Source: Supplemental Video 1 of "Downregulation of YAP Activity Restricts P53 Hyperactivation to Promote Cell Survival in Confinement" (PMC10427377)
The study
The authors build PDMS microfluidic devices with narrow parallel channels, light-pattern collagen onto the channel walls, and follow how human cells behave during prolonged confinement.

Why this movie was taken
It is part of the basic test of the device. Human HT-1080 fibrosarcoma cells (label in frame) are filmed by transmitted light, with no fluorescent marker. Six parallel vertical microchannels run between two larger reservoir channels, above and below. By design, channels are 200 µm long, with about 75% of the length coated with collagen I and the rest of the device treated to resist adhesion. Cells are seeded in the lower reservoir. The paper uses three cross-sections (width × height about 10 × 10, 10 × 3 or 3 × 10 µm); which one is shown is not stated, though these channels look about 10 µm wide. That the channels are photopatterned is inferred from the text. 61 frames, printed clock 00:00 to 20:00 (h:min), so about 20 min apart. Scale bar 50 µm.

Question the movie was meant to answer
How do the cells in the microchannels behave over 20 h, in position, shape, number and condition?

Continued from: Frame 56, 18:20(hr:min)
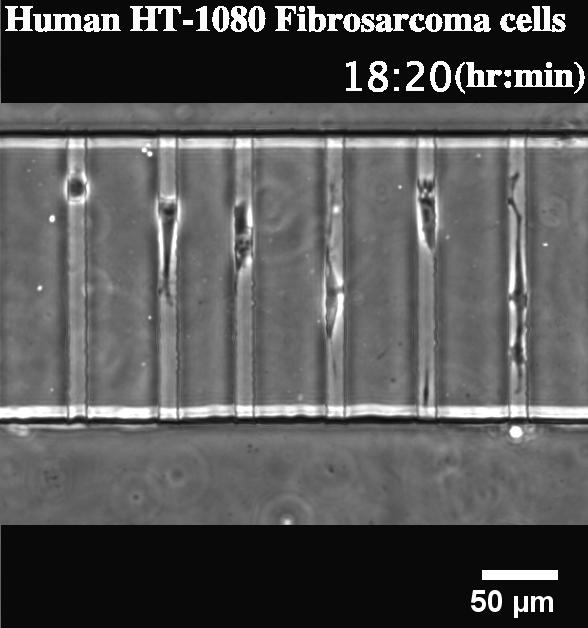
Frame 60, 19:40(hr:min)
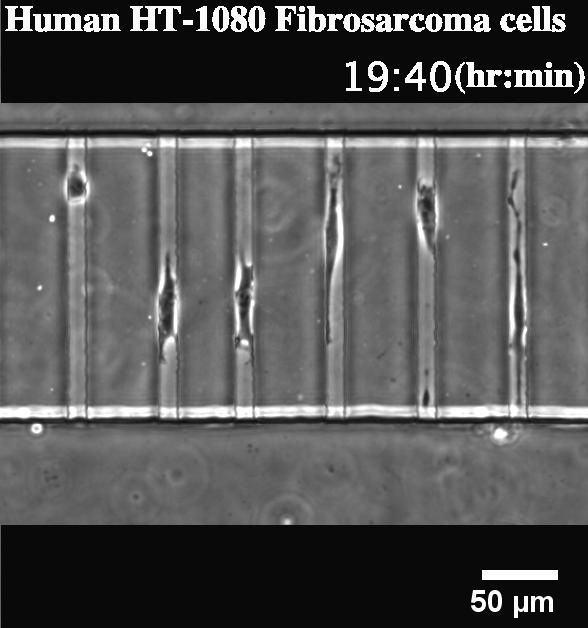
The second cell finally commits downward, ending more than seven hours anchored near the proposed upper limit. Its lower end fills with granular cytoplasm while the upper grip holds; then the grip releases and the rear drops about 35 µm between 19:00 and 19:20. That sequence fits contractile tension breaking long-lived adhesions once a new front has traction.

The third cell also turns: a thin process grows down, partly withdraws, and the body follows. The fourth climbs quickly, then stretches to about 120 µm as its lower tail lengthens and a faint upper lobe reaches within roughly 10 µm of the upper mouth. That is about as far as the first cell got at 03:00, but here only a thin lobe goes, so the limit restrains bodies more than protrusions.

The fifth extends and withdraws a downward process of about 40 µm while its separated fragment condenses near the mouth, supporting severing. The sixth remains stretched, and the first compact. In the reservoir, the bright sphere shifts about 10 µm. No channel exit or division is evident.

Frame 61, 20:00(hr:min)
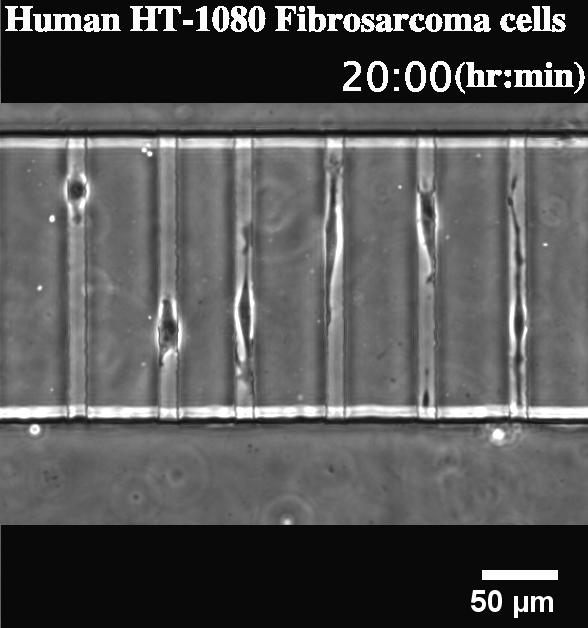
The cells end the film still changing polarity, and the third shows it best. Its lower front advances roughly 20 µm toward the lower mouth while a new irregular process grows about 20 µm back up the channel, lengthening it from about 75 to 115 µm. Probably two actin fronts now compete, so its downward run is less settled than I implied. The second instead pulls in about 25 µm of upper tail while its lower end holds, consistent with rear contraction. The fifth regrows its downward process by about 15–20 µm. The sixth's cytoplasm gathers into a lower bulge between long, thin processes, and the fourth's upper lobe gains no ground as its lower tail shortens. Even the compact first cell, nearly motionless for more than five hours, puts out a small lobe below, possibly a bleb or a probe.

Over 20 h, the six remaining channel cells stayed confined and showed no clear death; five shuttled while the first moved little after its early climb. One early cell exited. The only probable division was in the reservoir.

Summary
HT-1080 cells probably pull themselves along collagen by actin-driven protrusion at the front and myosin-driven release at the rear, and confinement allows only one axis of travel. At 00:00 probably seven cells occupy the six channels. By 01:20 the fifth channel's pair separates, and one cell exits into the lower reservoir by 02:20. The remaining six stay inside.

Five of them shuttle at up to about 2 µm/min. From 03:20 their bodies repeatedly stop about 35 µm below the upper mouth, which fits an uncoated upper segment, although late processes reach farther. At the lower mouth they contract into plugs and turn back. Reversals often begin with a process growing from the former rear, followed by the body; other cells on narrow adhesive lanes also turn at lane ends, and lasting rear protrusions favour reversal (PMC11062138). The second and sixth cells instead spend hours stretched, with one end still gripping. The first climbs past the limit by 03:20 and then barely moves. At 20:00 polarity is still changing. In the reservoir, one probable division occurs by 10:00, and another cell becomes a bright sphere by 14:20.

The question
The movie answers partly. Position and shape are clear: 03:40, 07:20 and 14:20 show cells held between the lower mouth and the upper limit, switching between plugs of 15–25 µm and stretched bodies that reach about 140 µm by 18:20. Number is fairly clear: probably seven cells become six through one early exit (01:20–02:20), and no channel cell visibly divides. Condition is only partly answered: continued protrusion at 20:00 shows live, active cells, but without viability or nuclear markers, sublethal damage cannot be excluded. Nor can the movie show that collagen causes the turns, because the coating is invisible, there is no uncoated control, and only six channels are filmed. Matrix that cells lay down themselves could also set turning points, as proposed elsewhere (PMC11062138).

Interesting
1. The fifth cell probably loses its rear. A tail left at the lower mouth as the cell climbs from 14:00 is separated by a clear gap from 15:00, shifts independently toward the mouth around 17:00–17:20, and persists, condensed, at 20:00. Adhesions may have outlasted the membrane bridge. Moderate to high confidence in the separation, low on cause; a membrane dye with an integrin or paxillin reporter, filmed every minute, would test it.

2. The first cell stays compact across the limit for over 16 hours without dying visibly, and hardly changes from 14:20 until a small lobe appears at 20:00. It may be short of ligand, but its base overlaps the level where other cells grip, so arrest or damage is at least as plausible. Low confidence on cause; image the collagen, add a viability dye, and later pattern collagen beneath such cells.

3. No channel cell divides in 20 h, while a reservoir cell probably does. Cultured HT-1080 cells double in about 26 h (PMC3383727), so in an unsynchronized population at that rate about 70% of cells should divide within 20 h, and none of six would be unlikely by chance. Confinement may delay mitosis, but seeding stress, medium or cell cycle stage could too. Many HT-1080 cells in 3D collagen stay elongated through mitosis (PMC4872764), so the constant cell count is better evidence than the lack of rounding. The absence is fairly certain, its cause only a guess; FUCCI reporters in many channels of differing widths, filmed for 48 h or more, would distinguish these.

